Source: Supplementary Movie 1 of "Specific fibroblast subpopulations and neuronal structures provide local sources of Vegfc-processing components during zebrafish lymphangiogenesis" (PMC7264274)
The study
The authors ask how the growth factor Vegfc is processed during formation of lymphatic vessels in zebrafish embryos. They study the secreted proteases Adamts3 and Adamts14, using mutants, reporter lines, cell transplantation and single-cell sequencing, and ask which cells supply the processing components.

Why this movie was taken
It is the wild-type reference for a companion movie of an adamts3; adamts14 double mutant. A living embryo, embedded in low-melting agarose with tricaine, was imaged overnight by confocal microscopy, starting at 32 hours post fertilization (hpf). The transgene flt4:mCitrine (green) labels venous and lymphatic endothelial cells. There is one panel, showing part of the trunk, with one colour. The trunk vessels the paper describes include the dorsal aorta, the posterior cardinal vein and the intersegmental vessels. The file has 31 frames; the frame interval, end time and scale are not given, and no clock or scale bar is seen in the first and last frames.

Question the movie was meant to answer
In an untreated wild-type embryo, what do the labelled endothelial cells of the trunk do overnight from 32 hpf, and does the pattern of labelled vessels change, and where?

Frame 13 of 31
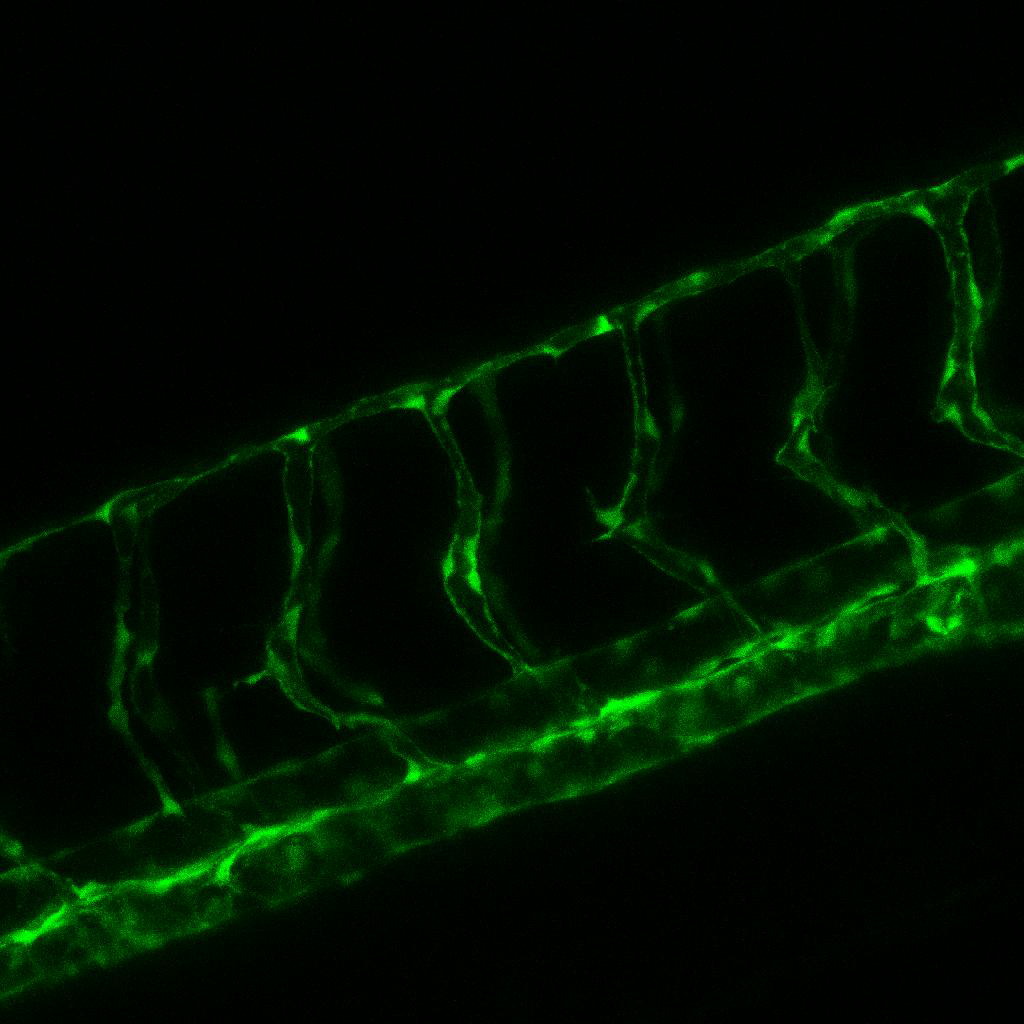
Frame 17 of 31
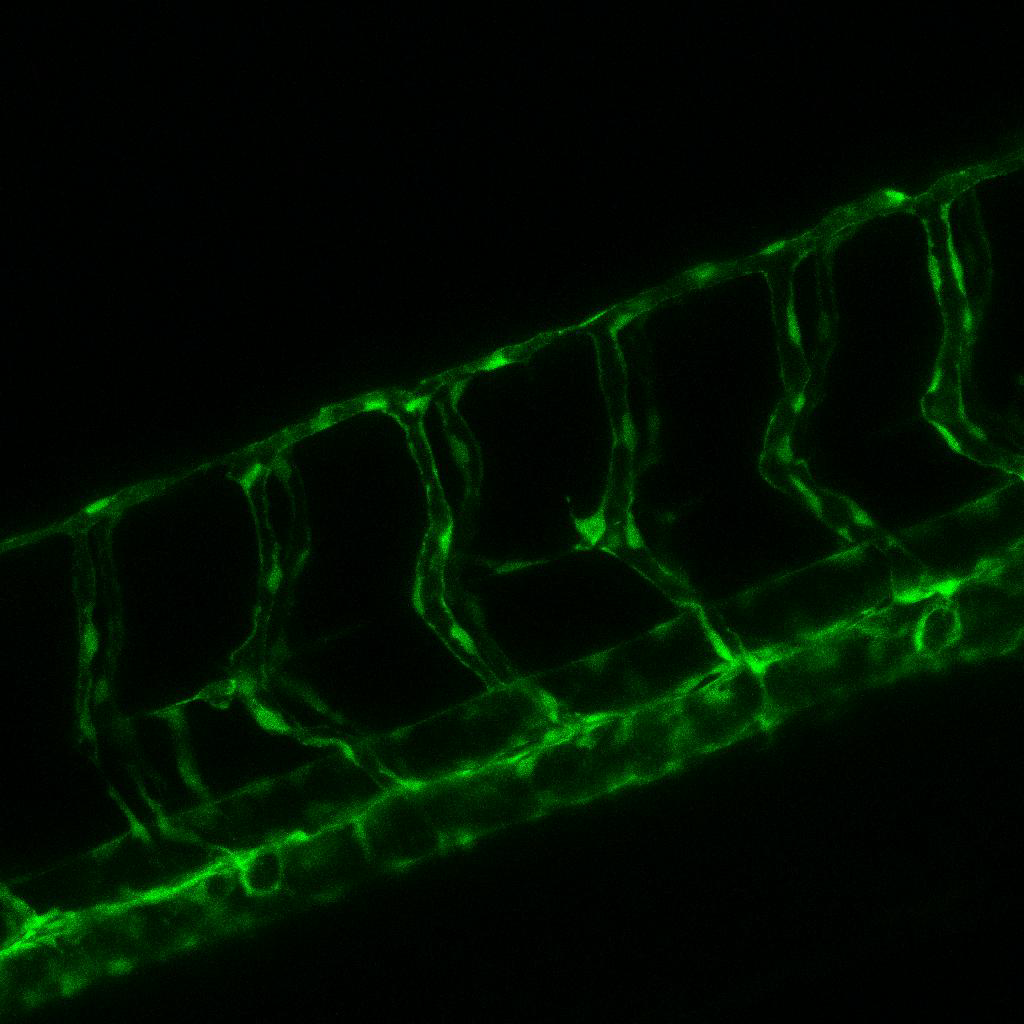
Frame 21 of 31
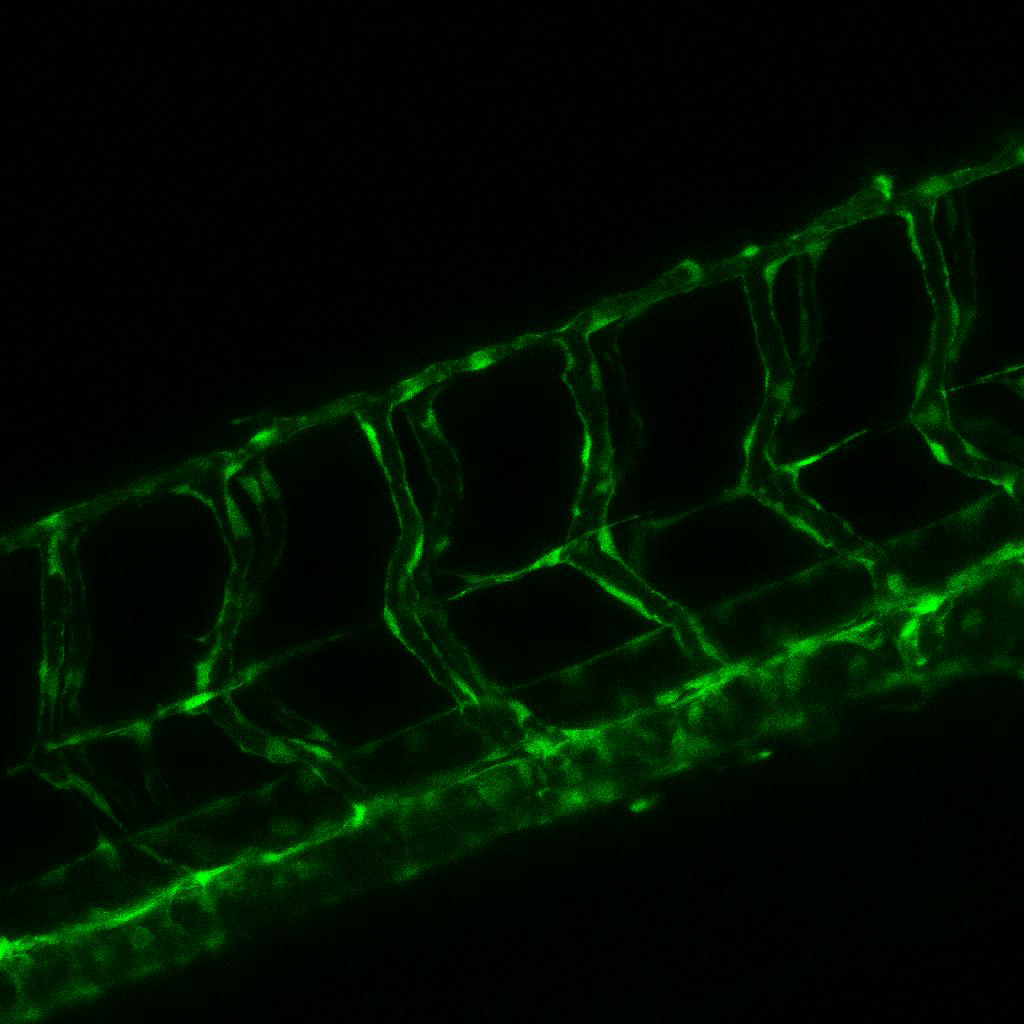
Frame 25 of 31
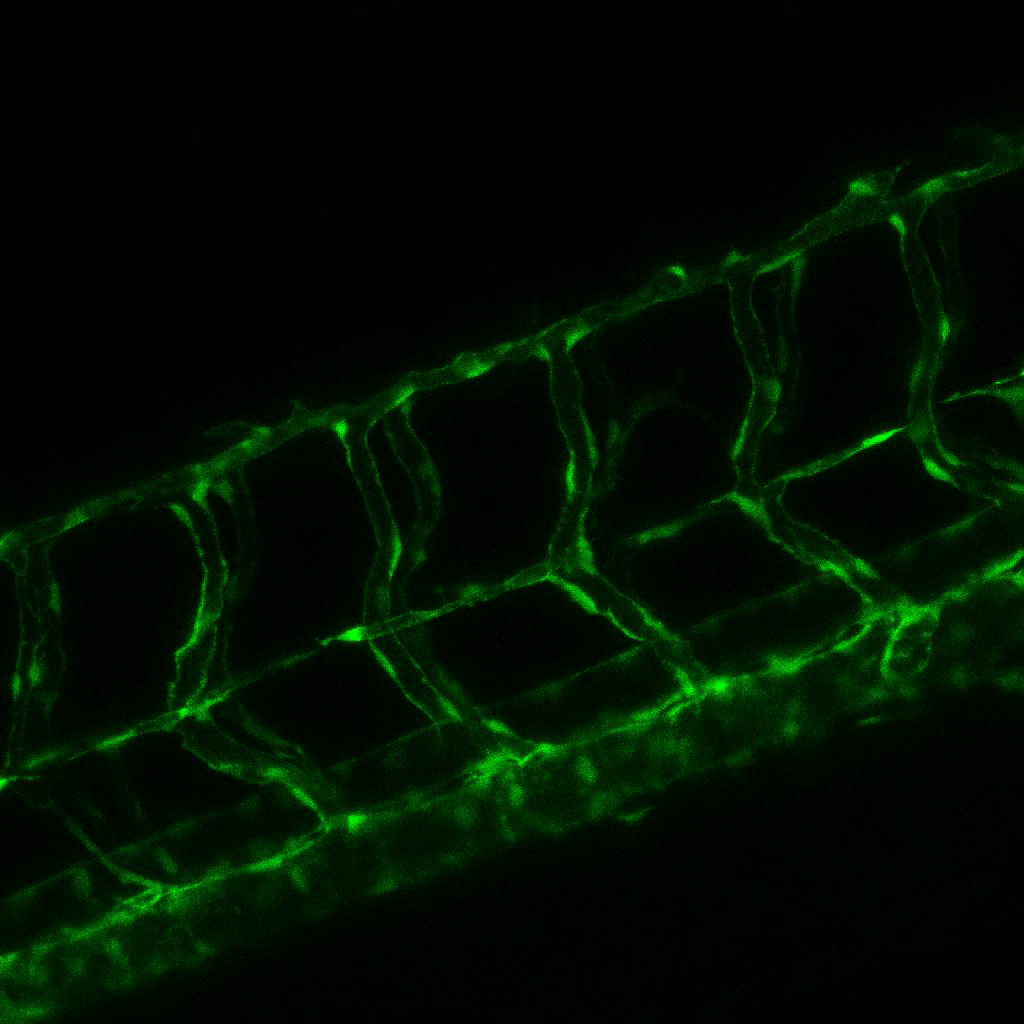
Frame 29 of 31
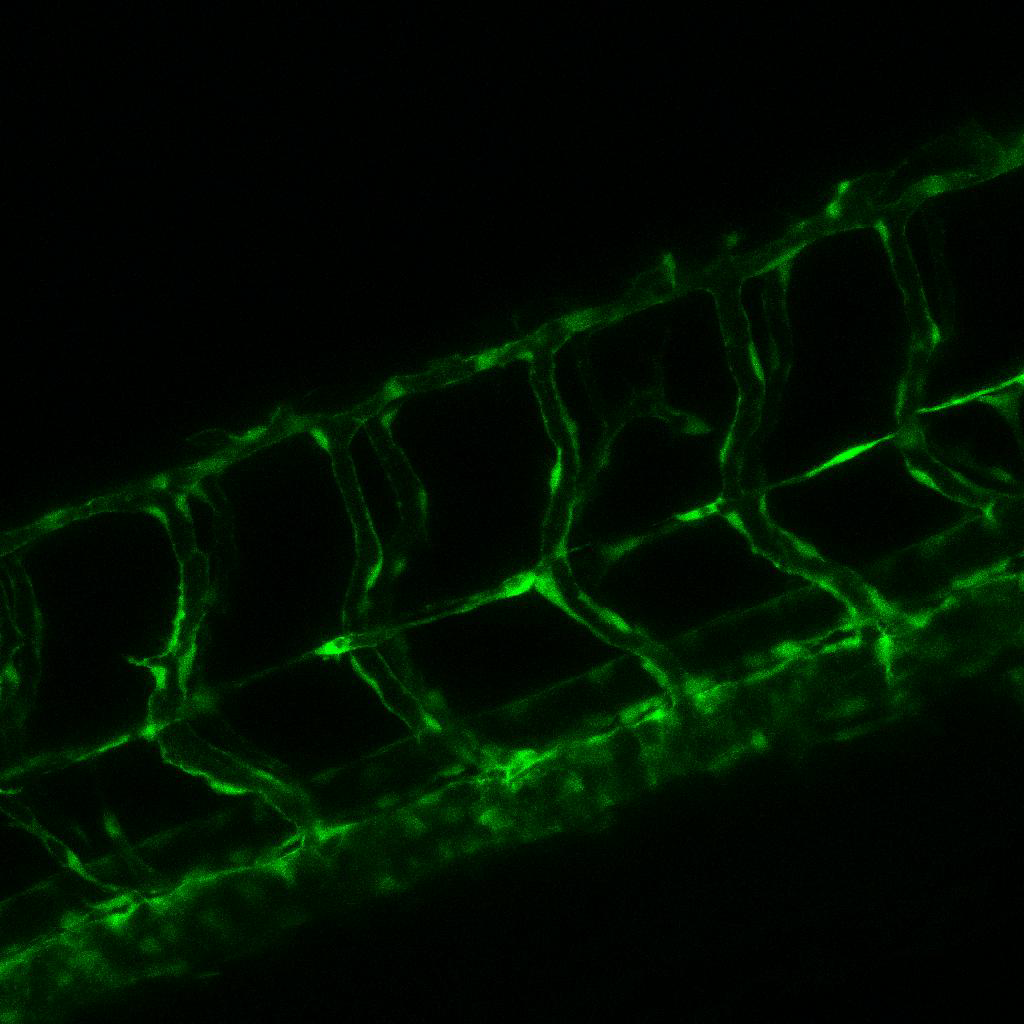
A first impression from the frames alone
A thin strand crosses the gap before a bright cell body leaves along it. Frames: a faint strand from the next stem is visible in frame 18 and spans the gap by frame 19. A bright body then appears at the third vessel's bend in frame 20, stretches onto the strand in frame 21 and lies near the next stem by frames 24-25. The order suggests that contact from a neighbour's process could trigger or guide exit, so a chain could be built by one cell recruiting another. Alternatively the strand is the migrating cell's own thin leading process, with the faint end simply seen first. Established: Vegfc-Flt4 signalling is needed for precursors to leave; a contact-based relay is inference.

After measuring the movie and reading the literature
Thin strand bridges gap before lymphatic precursor moves
In one zebrafish embryo a faint process crossed the gap between two vessels before a bright future lymphatic cell moved the other way along it; in this gap that cell already seemed to be on its way before contact, so the movie does not show one cell recruiting the next.

During lymphatic development in the zebrafish trunk, cells sprout from the cardinal vein, climb beside the intersegmental vessels and settle along the horizontal myoseptum. The first reader saw a thin strand cross a gap before a bright cell left along it, and asked whether one cell recruits the next. That causal question cannot be tested here: the movie has one colour, no depth, no cutting and one wild-type embryo.

The sequence is real. After drift correction the gap between vessel D and the next stem E is empty through frame 15. A faint line attached to E's bend appears in frame 17, at up to 9.6 sd above baseline, and reaches D's side in frame 19. A brighter process leaves D in frame 19, and its body lies near E by frames 24-25. I measured two more gaps: in 3 of 3 a dim strand spans first, and a brighter process advances from the other side with or after it, about 0 to 3 frames later. Three of three mutant gaps have no strand, but they have no sprouts either.

The strand is unlikely to be the D cell's own process, because it is first seen at E with nothing at D. The two lie several pixels apart in D-E over most of the strand, but overlap in B-C, so separate tracks are not general. Some dim structures may belong to the opposite body side; width did not settle this.

Recruitment is not supported. In the one cell tracked, a bright body is climbing D's wall by frame 17 and continues into the gap at similar average speed, about 25 then 29 px per frame. This is not clean: steps were 25, 8 and 41 px, and two bright peaks in frames 18-19 leave identity uncertain. A knob at D's bend brightens only one to two frames before the strand. In B-C, C's bend protrudes by frames 11-13, before the strand at frame 14. The repeated order counts for a relay, but when two cells enter a gap one must be first. Independent cells sharing a corridor, which the paper reports to express vegfc and its processing factors, is the simplest account; it is inference. Steering by the strand remains possible at about 15%.

The paper uses the movie to show sprouting. Fig. 1c-e and Supplementary Fig. 1b-e show the finished row with thin connecting processes, not its order. The nearest paper opened, on Grb2b, describes sprouts, filopodia and connections in this reporter. What is left as new is a descriptive order in three gaps of one embryo. Two-colour mosaics with depth, and cutting the strand before the second cell turns, would decide.

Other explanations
Probabilities overlap where stated. 
1. Contact triggers departure: about 8%. For: order in 3 of 3 gaps, zero-frame lag in D-E. Against: cell climbing before contact in 1 of 1 tracked, bend protruding first in B-C, variable lag. With two cells entering a gap, one must come first, so order alone says little. 
2. Strand steers the second cell without triggering it: about 15%. For: shared corridor in 3 of 3 gaps, overlapping tracks in B-C. Against: offset in D-E; tissue cues along the myoseptum would give the same. 
3. Strand is the D cell's own leading process: about 4%. Against: attached at E with no signal at D in f17-18. One colour cannot fully exclude it. 
4. Strand lies on the opposite body side and overlaps only in projection: about 40%, a version of the best explanation. For: dim, broad, offset; the dim C-D cell has a dim stalk beside vessel C. Against: dim C-D process is only 5-6 px wide, so width does not prove depth. 
5. Noise, drift or compression: under 2%.

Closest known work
All opened, read by keyword. 
Nearest: PMC8205915 (Grb2b): 30-48 hpf time-lapse of the same flt4:mCitrine reporter; sprouts from the vein, small filopodia that retract, stable connections to arteries. Same: protruding sprout cells reaching the myoseptum. Different: process-to-process order between segments is not described in passages read. 
PMC7264274 (source): same movie and end state, no order analysis. 
PMC6737902: sprouts usually connect to the vessel before precursors detach, and can emerge even where it became a vein; no strand. 
PMC7904002 (Vasohibin 1): aberrant protrusions reach neighbouring vessels almost six times more often in morphants. 
PMC6516831 (Yap1): wild-type time-lapse 32-65 hpf; fusion of adjacent sprouts in mutants. 
PMC10900589 (Sorbs1): longitudinal string of parachordal cells. 
PMC9042226: later migration guided by mural-cell contact; different cell pair. 
PMC7387577: review; sprout fates, no relay in passages read. 
Left as new: only the descriptive order, dim strand before opposite-direction cell, in 3 of 3 gaps of one embryo.

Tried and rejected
Own leading process: disfavoured by attachment at E and growth direction. Trigger: not supported in the one gap tracked, not excluded. Width as depth test: inconclusive. E-bend brightness as the strand's owner: fluctuates with the wall, not used. Mutant as contact control: invalid, no sprouts. Separate tracks as a general rule: not kept, since B-C tracks overlap.

